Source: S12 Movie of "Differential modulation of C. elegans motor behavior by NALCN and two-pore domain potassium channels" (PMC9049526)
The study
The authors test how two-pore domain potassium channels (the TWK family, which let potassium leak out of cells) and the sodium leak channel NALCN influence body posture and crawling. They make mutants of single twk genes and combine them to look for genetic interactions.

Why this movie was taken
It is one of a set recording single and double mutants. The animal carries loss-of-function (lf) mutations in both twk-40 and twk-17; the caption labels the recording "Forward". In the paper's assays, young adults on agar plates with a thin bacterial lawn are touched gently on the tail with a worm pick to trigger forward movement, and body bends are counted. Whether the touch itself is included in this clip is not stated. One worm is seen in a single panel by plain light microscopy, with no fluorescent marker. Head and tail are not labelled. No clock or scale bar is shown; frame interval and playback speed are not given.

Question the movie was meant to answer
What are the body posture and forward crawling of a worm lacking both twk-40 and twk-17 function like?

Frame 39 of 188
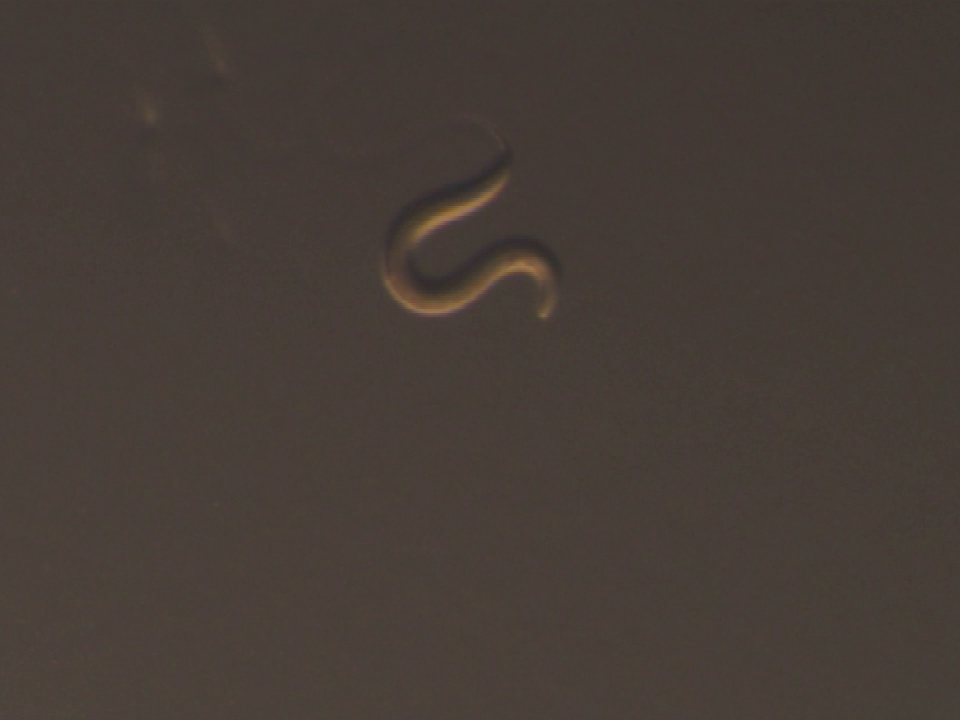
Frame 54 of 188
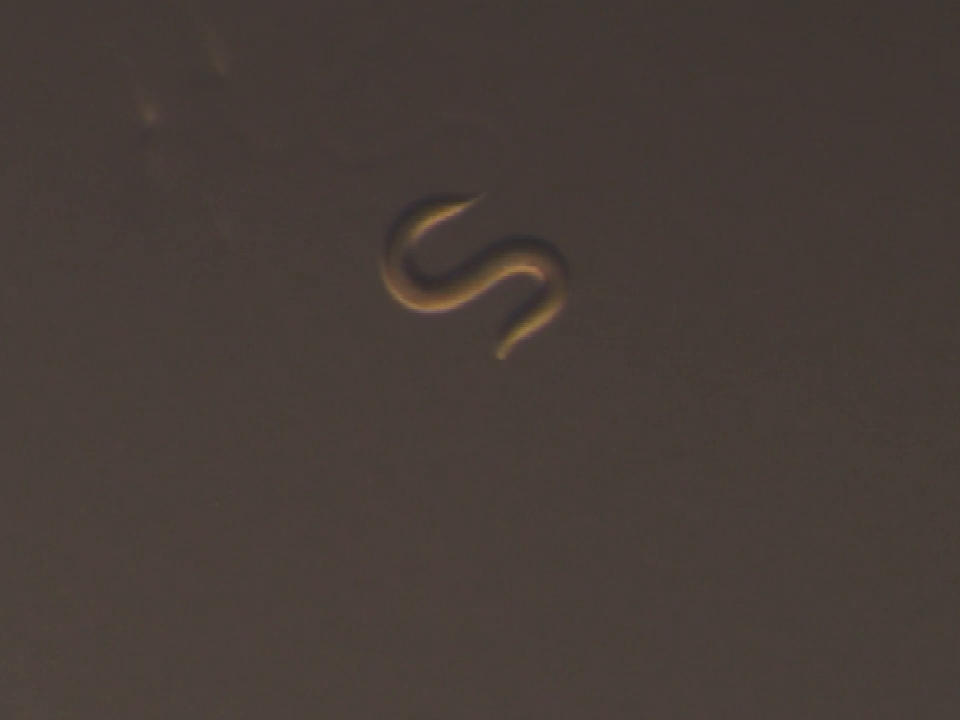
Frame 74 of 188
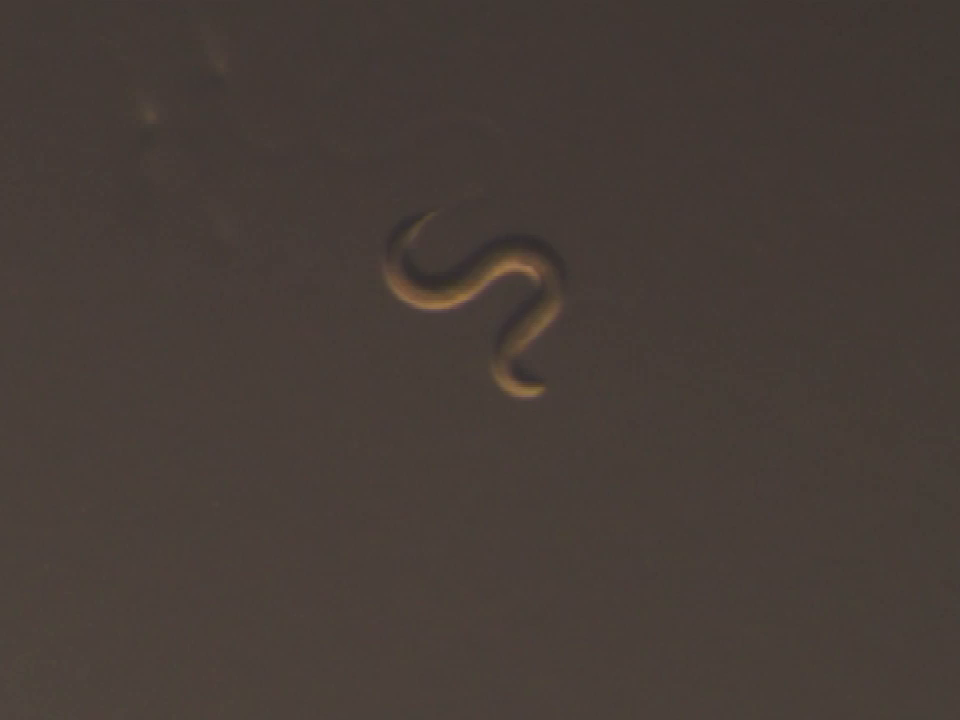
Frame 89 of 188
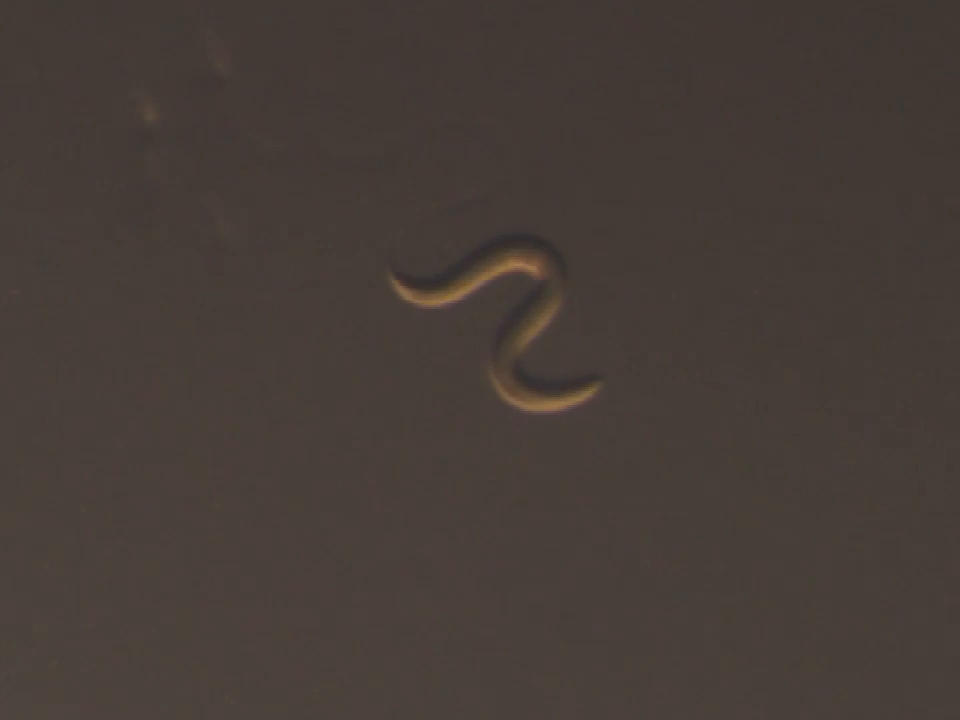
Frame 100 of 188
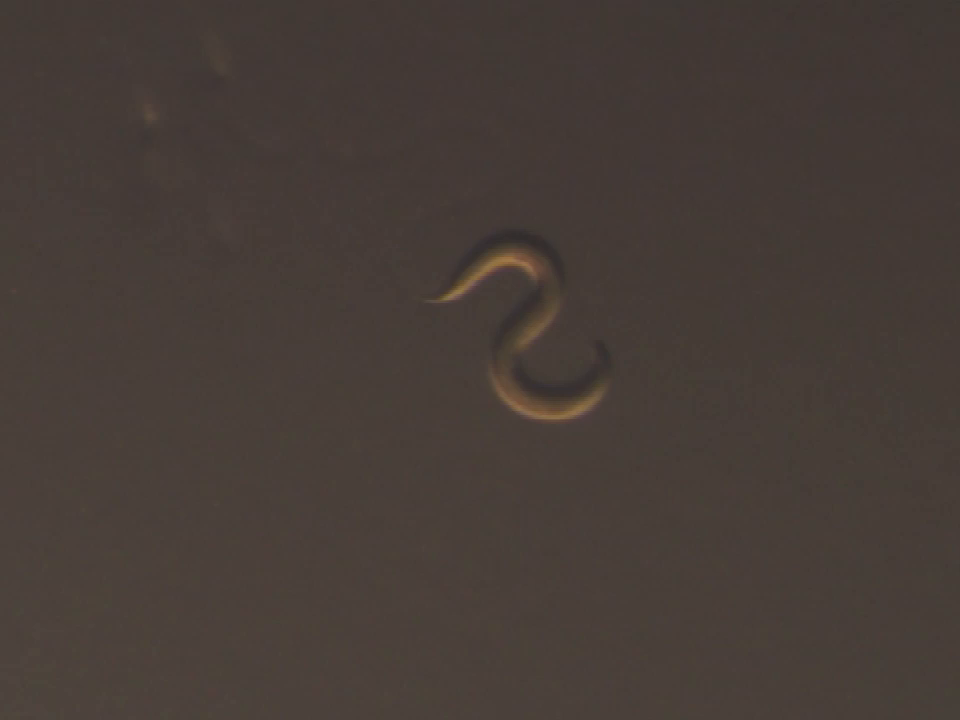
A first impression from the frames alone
Deep head bends seem to be built in two same-side steps with a brief easing between them. Frames: in three consecutive bends the head curls or kinks to one side, partly straightens or tilts back, then curls again to the SAME side instead of alternating. First bend: kink at 27, straight extension at 32, renewed curl at 37-43. Second, opposite bend: hook at 69-79, opened head at 85-90, inward hook again at 95-100. Third: bend at 121-127, counter-tilt at 132, straight at 137, curl at 142-153. The notes treated the easing and counter-tilt as isolated events, but they recur in every complete head bend of the clip. Established knowledge: head movements can be faster than, and partly separate from, the body wave. Inference: the large bends may come from adding two same-side head contractions before a switch, rather than from one stronger contraction. Losing potassium leak could prolong the side-to-side state of neck muscle or motor neurons while a faster head rhythm continues on top. The second bend, the longest-held, has the clearest double step. Without a control it may be ordinary head casting made visible by deep bending.

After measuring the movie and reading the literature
Head curls repeat within one slow body bend
In this double-mutant worm the head curls, eases and curls again to the same side in 3 of 3 body bends, which also happens in 3 of 3 bends of the twk-40 single mutant and weakly in wild type, and most likely shows the known head-cast rhythm riding on slow crawling.

What could not be tested comes first: one animal per genotype, no stated playback speed and no neural recording. Cause is therefore inferred.

What is seen is clear. In 3 of 3 bends of this twk-40;twk-17 worm, the head curls to one side, opens, and curls again to the same side before switching. Head angle goes 71, 37, 63 degrees in the first bend and 28, -27, 57 in the third, and a second estimator on the same masks agrees in order. In the second bend the head opens without reversing; the positive values there are tracing errors, and a suspected third curl is not visible.

The controls narrow the meaning. The twk-40(lf) single mutant shows the same staging in 3 of 3 complete bends, once with three curls. The twk-17(lf) worm, whose bends have normal depth, shows it in 1 of 2. Wild type shows only slight easing in 2 of 3 bends, at the limit of my measurements, and a single hook in the third. Two other twk-40 doubles show no clear double step in the stretches viewed. So the staging is not special to this double mutant and does not need very deep bends, but it is also not shown at this size in wild type.

The closest known behaviour is the head-cast. In wild type, SMD neurons drive head movements at about 1 Hz, nested within body bends, biased by the side of the previous bend and commoner in long cycles. The double mutant makes 15.6 forward bends in 30 seconds against 30.0 in wild type, leaving more time for casts. This is my preferred reading, at about 70%. Against it, twk-40(lf) is barely slowed (28.2) yet stages every bend, and its curls are closer together than the double's. Loss of twk-40 may therefore enlarge casts itself; I give that about 20-25%.

The idea that two added contractions build the deep bend is weak. In the first bend the neck keeps deepening while the head eases; in the third, neck and head fall and rise together, which favours it; the second cannot be read.

The source paper scores depth and number of bends. The passages, Table 1, Figs 1 and 6, and S1 Text passages examined do not describe staging. Head angle against bend duration in many worms of each genotype would decide whether anything beyond ordinary head-casting is present.

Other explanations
(a) Loss of twk-40 itself enlarges head-casts: about 25%. For: 3/3 bends in the double and 3/3 in twk-40(lf), weak in N2. Against: twk-2;twk-40 and twk-48 twk-40 show no clear double step; twk-17(lf) shows it once without loss of twk-40; one animal each and different plate surfaces.
(b) The large bends are built by adding two same-side contractions: about 8%. For: in bend 3 the neck curve falls and rises again with the head (a check plot). Against: in bend 1 the neck curve keeps rising while the head eases (same plot); bend 2 neck trace is broken; twk-17(lf) stages a bend of normal depth.
(c) Geometry only, the head moving forward past its own kink: about 10% overall, likely contributing to f27-32. Against: it cannot give the opposite nose tilt at f130-134.
(d) Tracking, compression or shading artefact: under 3%; the curls are plain by eye. These chances overlap.

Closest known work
PMC7014571 (Kaplan 2020, passages opened) is nearest: ~1 Hz SMD-driven head-casts nested in ~0.5 Hz propagated bends in wild type, biased by the side of the previous bend, more frequent in long cycles. Same: faster head movement on a held bend. Left as new: seeing it in these twk mutants, with larger easing than in the N2 clip. PMC9049526 (source, opened in part): bend depth and number only. PMC8560089 (not opened, abstract): asymmetric bending and unbending within a cycle. PMC4854516 (not opened, abstract): head-bend amplitude control by RME.

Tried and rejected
Whole-body skeletons broke at lighting nulls; a check returned nothing. Nose tracking failed on parts of N2 and late twk-40(lf); those values are dropped and the bends read by eye. N2 at f48-55 was contaminated by a lawn wrinkle. N2 nose angle 58, 24, 43 deg at f36, f40, f42 is repeated by the second estimator only coarsely (56, 31, 72, with a change of seed at f42-44), so it counts as weak. N2 f57-66 did not give two peaks with the second estimator (-69, -38, -25, -19); that easing is by eye only. The earlier '4 of 5 movies' count was too generous after recounting by bend. A search on TWK-40 listed no head-cast paper.

